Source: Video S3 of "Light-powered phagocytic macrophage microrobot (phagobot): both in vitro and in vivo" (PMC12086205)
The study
The authors aim a tightly focused near-infrared laser (1064 nm, spot about 2 µm) at single macrophages, in culture and in living zebrafish larvae, and test whether light alone, without genetic modification or added materials, can change their state and behaviour.

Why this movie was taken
It belongs to the motion-control tests in culture. The cells are RAW264.7 mouse macrophages in a glass-bottom dish at 37 °C, 5% CO2. In this type of test the laser is first held still on the edge of one cell, for 3 min in the standard protocol, then moved along a planned path at thin extensions of the cell (filopodia). Single panel, transmitted light, no fluorescence. Going by the paper's figures, the red dot marks the laser position and the red arrow its direction of movement; text labels name the step. Other round cells in view are not identified. "32X" is probably the playback speed; no clock is visible in the frames checked. Laser power for this clip and any stage movement are not stated. Scale bar 10 µm.

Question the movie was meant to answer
What do the shape and position of the cell do, if anything, while the laser is held on its edge and then moved?

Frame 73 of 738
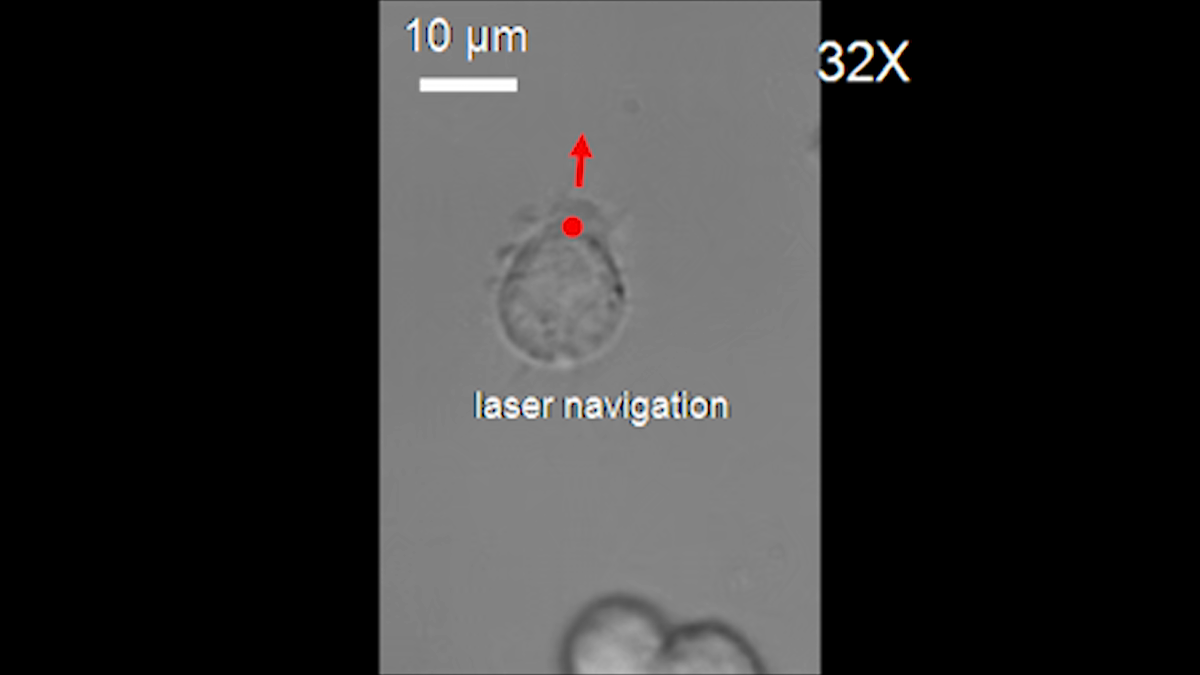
The target is a RAW264.7 macrophage, a cell that crawls and samples its surroundings by remodelling the actin cortex under its membrane. In macrophages generally, Rac- and Cdc42-driven actin assembly pushes out ruffles, lamellipodia and filopodia, adhesions to the glass give that push traction, and Rho-driven myosin contraction pulls in the rear. An unstimulated cell on glass often stays round, with little lasting polarity. The experiment asks whether focused near-infrared light at one edge can impose a front. It could act through local heating, calcium entry or optical force on membrane and filopodia, and shape alone will not separate these.

The cell is already asymmetric: its body is about 13 µm wide and compact, but it tapers toward the laser, where a thin, low-contrast protrusion extends a few micrometres past the spot. Small ruffles or short filopodia fringe this side and the adjacent flank, while the opposite edge is rounded, with only a faint fibre trailing from one side of it, so protrusive activity is probably concentrated at the laser-facing side. The label reads "laser navigation" and the arrow points outward, so the stationary hold has probably ended. Without an earlier view, I cannot say whether light created this polarity or the spot was placed on an existing protrusion. The two neighbours, round and without visible protrusions, are only a loose comparison.

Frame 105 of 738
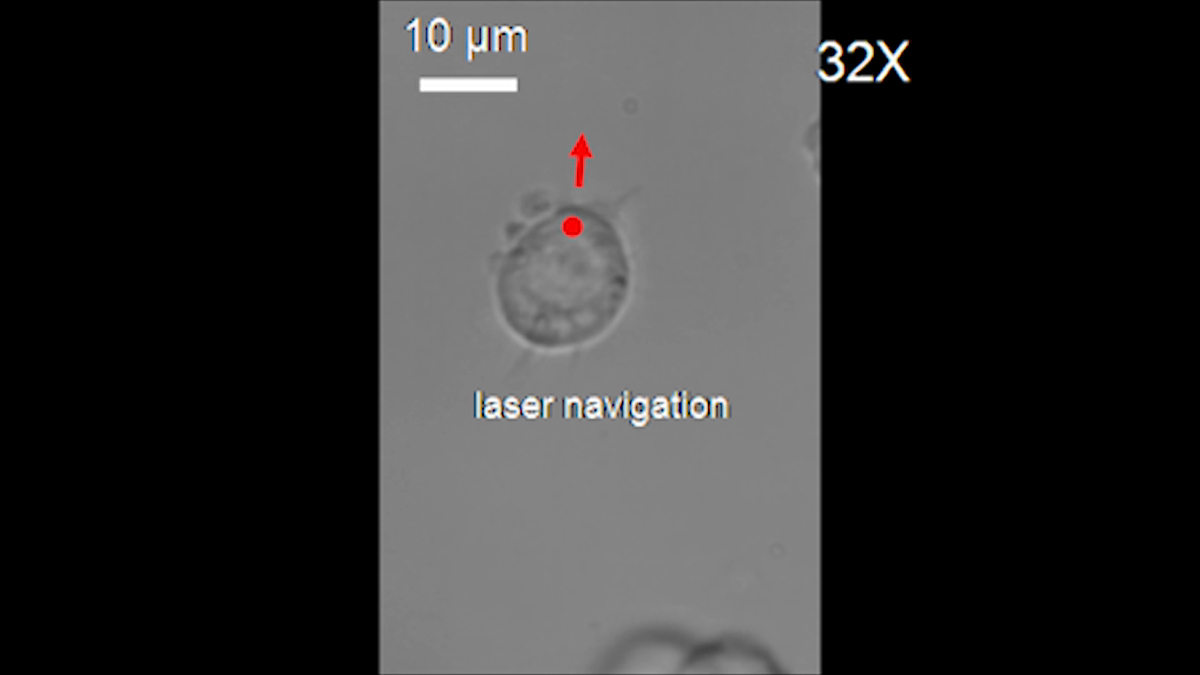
The macrophage is pulling its body into the protrusion it already had, the contractile half of a crawling step. Its rear edge gradually draws in by about 1.5-2 µm in the arrow's direction and the main body fills the tapered front, but the outer margin of the thin protrusion does not advance. The cell therefore becomes shorter and rounder, probably through myosin contraction against front adhesions.

Thin fibres trail from the rear, probably retraction fibres still stuck to the glass; faint traces of them were there at the start. Rounded blebs or ruffles stand out on one shoulder and a slender filopodium on the other, though a focus change around frame 100 sharpens some of this.

The neighbours shift the opposite way, so one shared stage movement cannot explain the advance. The marker has not moved and now lies inside the cell edge, so this step is towards and past the spot, not yet following a moving one. Optical pulling or spontaneous crawling remain possible.

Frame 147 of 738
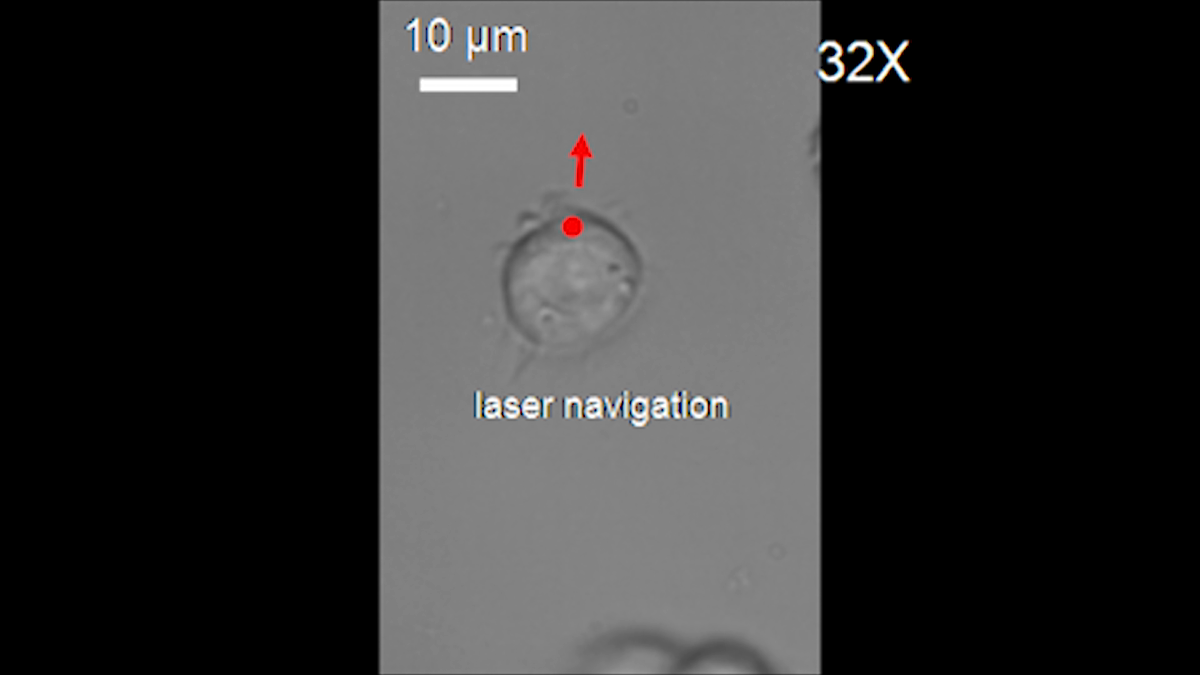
The macrophage stops advancing along the arrow and slews sideways instead. Its body centre shifts about 1 µm toward the flank away from the ruffles, where the margin bulges into a blunt corner, while the front margin slips back by about 0.5 µm. The shift is gradual, and small specks on the glass stay put, so this is cell movement rather than the stage.

The ruffles or blebs on the shoulder flatten and slide toward the front, while a dark granule near the bulging flank drifts rearward. This probably reflects a slight turning of the body and cortex around anchored points, with actomyosin tension redistributed between adhesions. One long rear fibre stays attached, so that side remains tethered.

The marker is still fixed, so the bulge forms off its axis: the earlier step is not sustained, and ordinary spontaneous shape change becomes more plausible. The slender filopodium is fainter, partly through refocusing. The neighbours also shift.

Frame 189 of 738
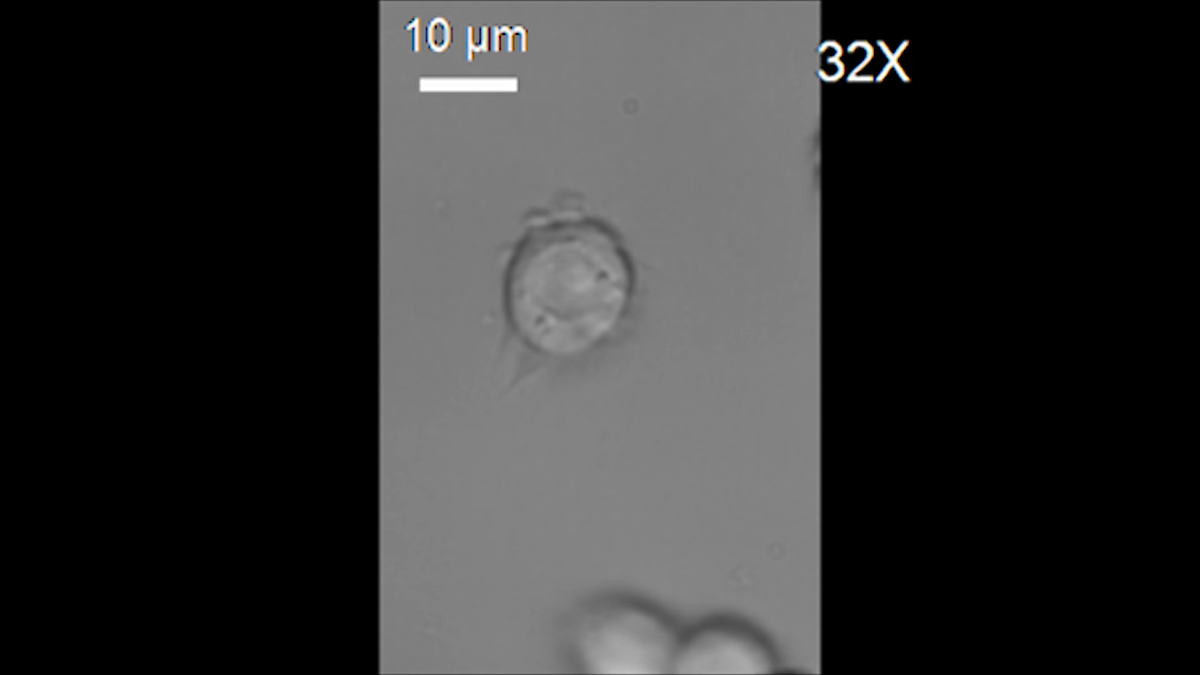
The macrophage rounds up and gives back part of its earlier step. Its front margin slips about 1 µm against the arrow's former direction and the side bulge flattens, while the rear moves only slightly outward, so the body narrows and its centre shifts back by roughly half a micrometre. Cortical actomyosin tension probably now outweighs protrusion.

The front ruffles stay almost in place as the body withdraws, so they stand out beyond a clear dark margin, probably still held by adhesions. At the rear, the tethering fibre now has a broader, triangular base, suggesting membrane still stuck to the glass. A focus change around frame 168 exaggerates the cell's smooth outline and these thin structures, but the front's retreat began before it.

The marker and label disappear early on, which may mean the laser is off or only unannotated, so this is not yet a clean light-off response. The out-of-focus neighbours also appear to shift abruptly with refocusing, while specks on the glass stay put. So far, no sustained navigation is visible.

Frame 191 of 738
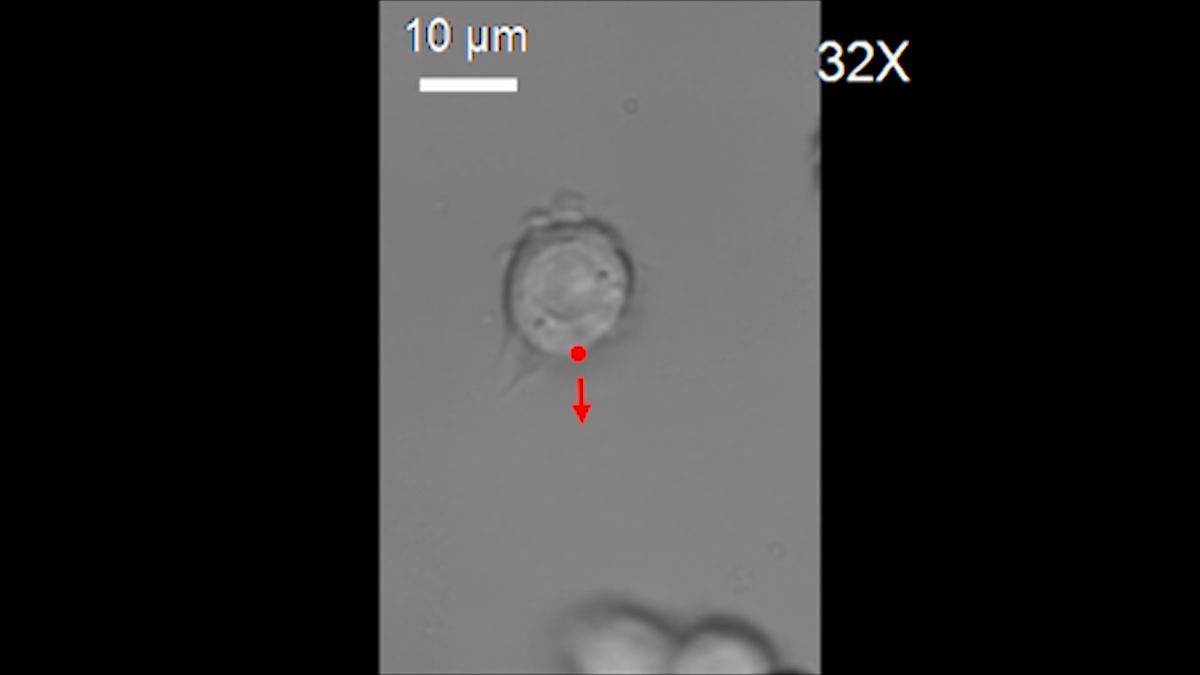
The macrophage has not visibly changed over these two frames, but it now faces a harder test: the marker returns at its former rear, with the arrow pointing roughly opposite to the first direction. The body is still rounded, about 13 µm wide, with ruffles held at the old front. The spot sits on the smooth lower margin, beside a faint grey fringe that could be thin membrane or defocus, and about 5 µm from the base of the tethering fibre.

In other crawling cells, Rac-driven protrusion and Rho-myosin contraction tend to exclude each other, so reversing direction usually means building a new front where contraction had dominated, then letting go of the old one. Neither has visibly begun. The body was already slipping slightly this way before the marker appeared, so a small shift along the new arrow would be weak evidence of guidance. An unannotated stationary hold may also have preceded this frame.

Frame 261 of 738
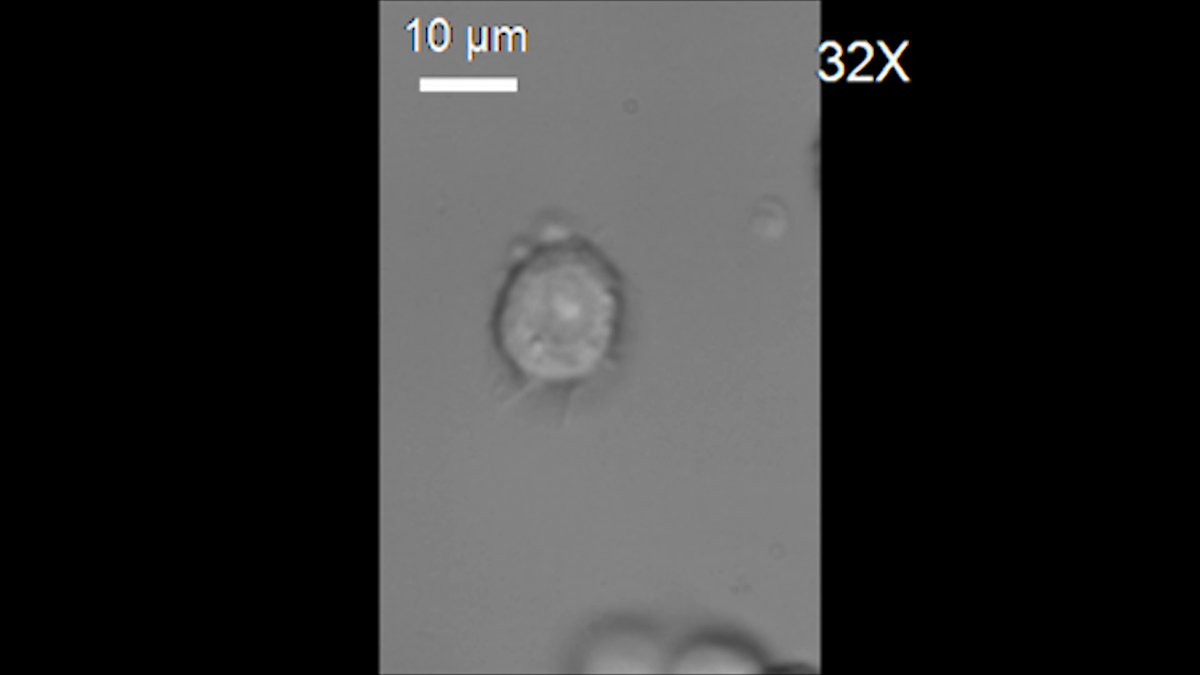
The macrophage is now moving along the new arrow, about 2 µm in this interval, so it has reversed its earlier step. Faint specks on the glass, which go in and out of focus with the cells, stay within about 0.2 µm, so this is movement of the cell over the dish and not drift. The neighbours and the cell at the field edge shift roughly the same way by 1-2 µm, but they must be moving on their own.

The advance quickens: about 1.2 µm over the 50 frames with the marker, then about 1 µm in the next 18 without it. Yet the body stays rounded and builds no broad new front, and the old-front ruffles and the tethering fibre travel with it, so the traction could come from thin membrane too faint to see here. A thin fibre about 4 µm long is now clear at the margin beside the former spot and points roughly along the arrow. It could be a Cdc42-driven filopodium, or membrane left on the glass; the arrow and refocusing hid its origin. Small blebs or ruffles also roughen the nearby flank, probably cortical remodelling.

The marker never moves, so the cell edge passes it. Faster movement after it disappears would fit a response that outlasts the light, as reported for near-infrared-guided growth cones and fibroblasts (PMC9954793), but the backward slip had begun before this marker appeared, so neither observation demonstrates guidance.

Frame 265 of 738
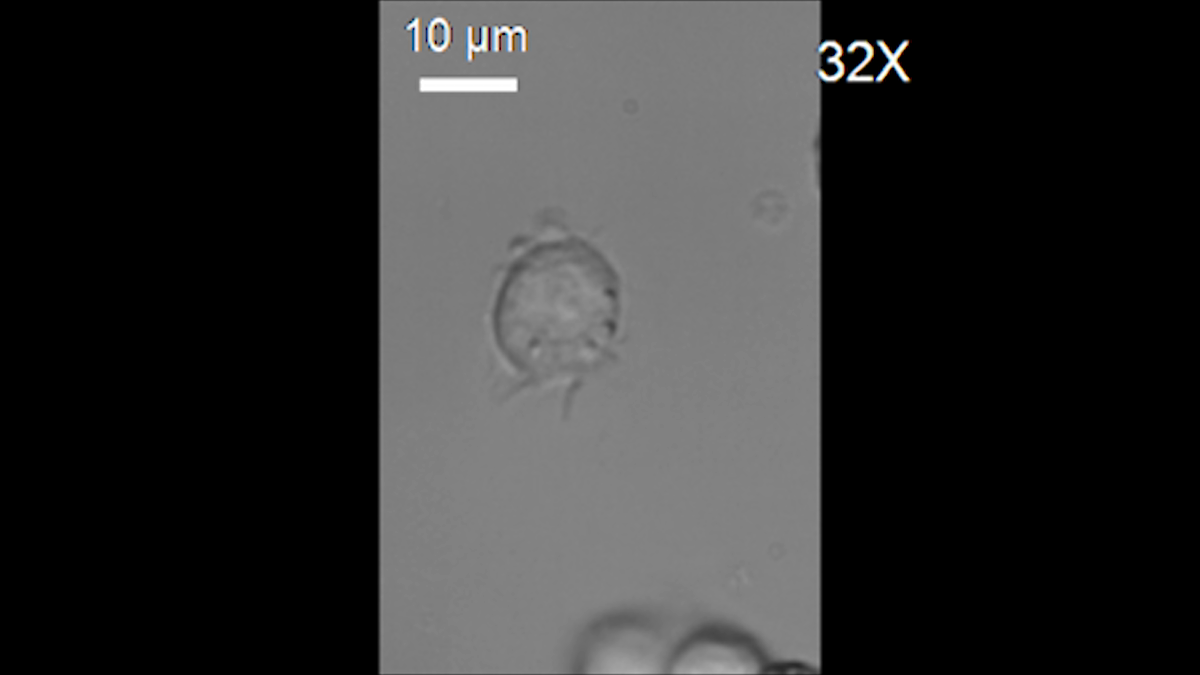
The macrophage has not visibly moved or changed shape over these four frames. The abrupt change in contrast between frames 263 and 264 is a refocus, so the apparent shift of about half a micrometre or more back toward the old front is not a retreat. The laser marker stays absent, so none of this is a light response.

The sharper view does show how the cell is organised. The fibre at the margin near the former laser spot and the older tether both remain joined to the body, short spikes project from the flank, and the ruffles persist at the old front. Thin membrane extensions on several sides suggest a cell probing or tethered in more than one direction, not one committed to a single front.

The bumps I called blebs or ruffles on that flank now appear as compact dark bodies at or just inside the edge, so some could be vesicles or membrane folds instead.

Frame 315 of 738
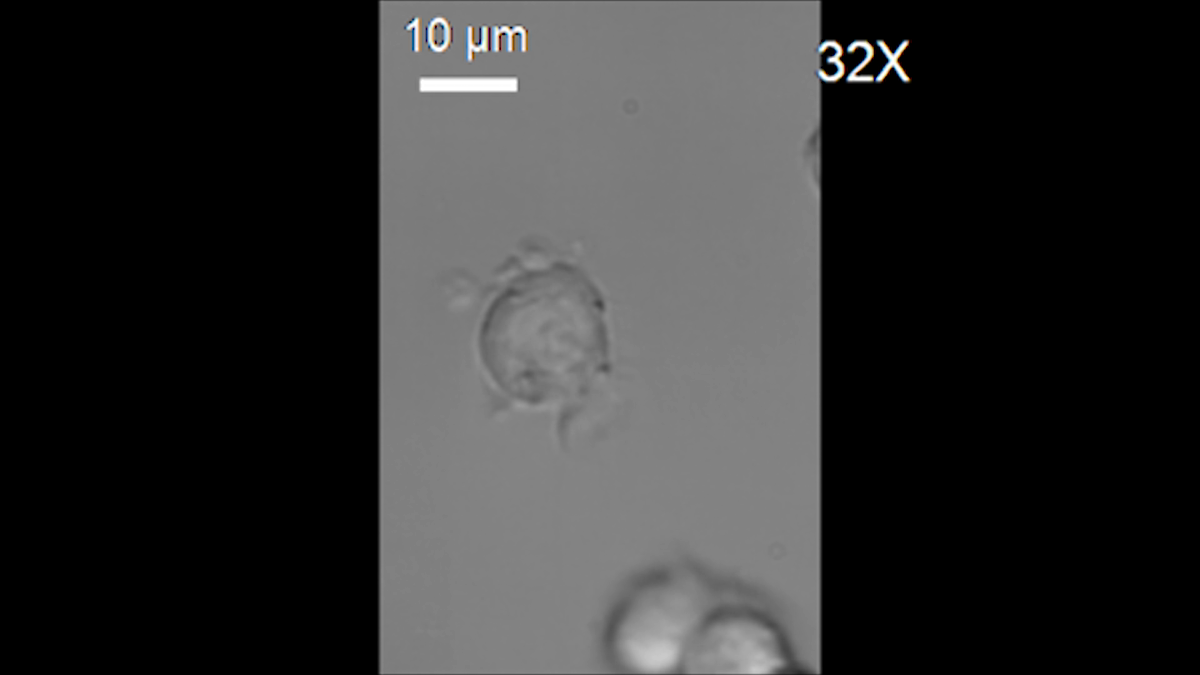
The macrophage advances about 3 µm with no laser marker present, mostly along the last arrow, and now appears to be building a broader front there. The fibre on this side moves ahead with the body, its tip advancing too, so it is probably a filopodium; membrane left on the glass would have stayed behind. From about frame 298 a faint veil fills in between it and the flank, probably a thin lamella of branched actin. The older tether shortens as the body closes on it, while the old-front ruffles are carried along behind.

The two lower neighbours shift the opposite way, so shared drift does not explain this movement, although weak adhesion and sliding could contribute. One neighbour also pushes out a rounded, then pointed margin without a marked laser, so spontaneous shape change is common here. The advance could be delayed persistence after light or ordinary crawling, perhaps toward neighbours. The granular body beside the old front floated past; the macrophage did not shed it.

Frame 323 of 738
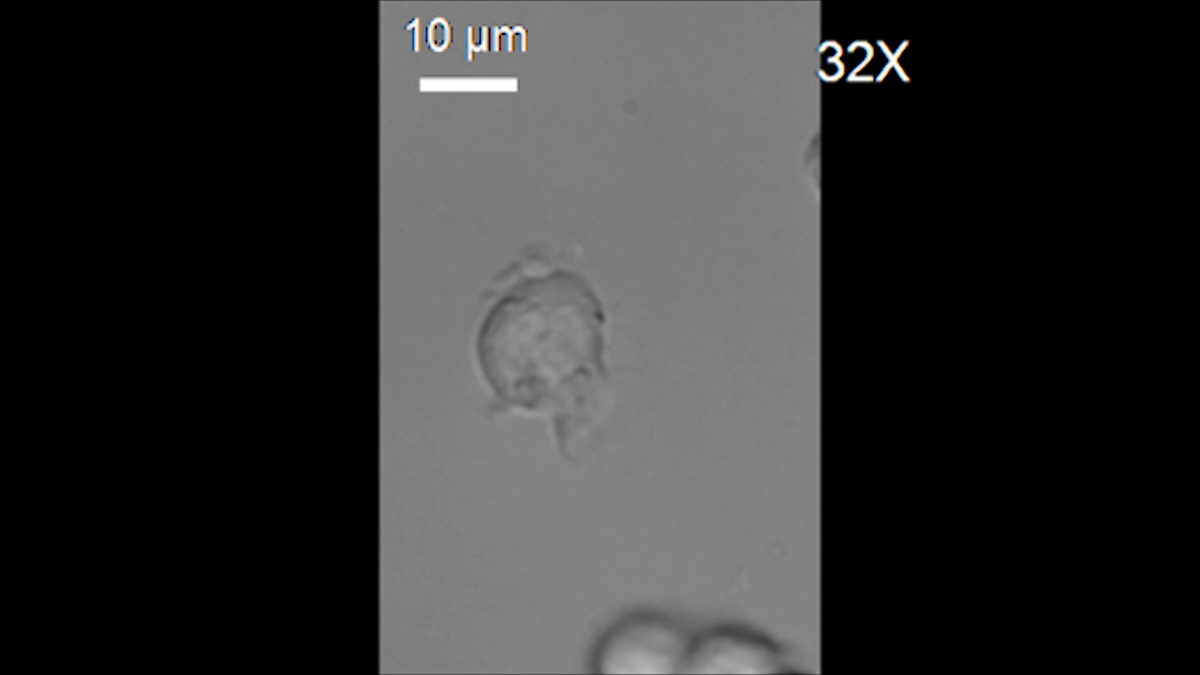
The macrophage keeps extending its newer front with no laser marker present, and the faint veil now looks continuous with the cell. The dark margin that separated them is interrupted, and a small granule beside the veil base moves about 1 µm toward the fibre. This probably means the thin lamella is gaining volume as cytoplasm follows actin-driven protrusion, although refocusing at frames 316 and 320 changes its visibility.

The filopodium-like fibre stays at one side of the veil, its tip advancing slightly over 1 µm and curving. The body follows by about 0.8 µm, while a faint speck on the glass just behind it moves no more than about 0.2 µm, so most of this is real translation that continues the last step, although the refocusing blurs its exact size. The cell at the field edge shifts similarly and is probably moving by itself. The old-front ruffles stay attached, so the cell has not fully resolved its former front.

The neighbour's pointed margin vanishes with the first refocus, so I can't call it a retraction, and my earlier use of that margin as evidence of spontaneous protrusion is weaker.

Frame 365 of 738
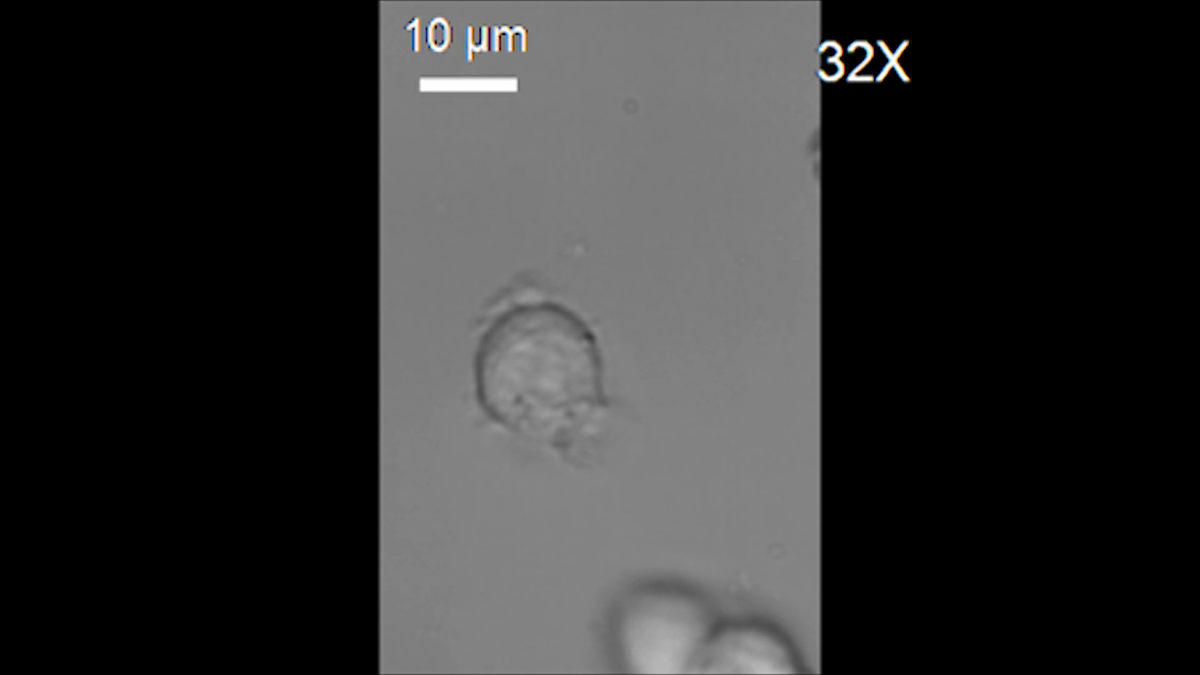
The macrophage moves its body forward into the front it has been building, with no laser marker present. Its trailing margin advances about 3 µm along the last arrow, but the tip of the leading fibre gains less than 1 µm, so the cell shortens. That fits adhesions holding the tip while actomyosin contraction brings the body up, although the adhesions themselves are not visible.

The front reorganises first. By frame 330 a second short fibre stands beside the first, with a tapered lamella between them, and by frame 344 the notch between this lamella and the old-tether side has straightened into one sloping edge. The tether is nearly absorbed, while the old-front ruffles are towed along. The softer front at the end partly reflects refocusing.

The largest step falls between frames 337 and 344, when the neighbours also jump the opposite way. Shared drift cannot explain this approach, but a time gap could explain its abruptness. Delayed light response and spontaneous crawling both remain possible.

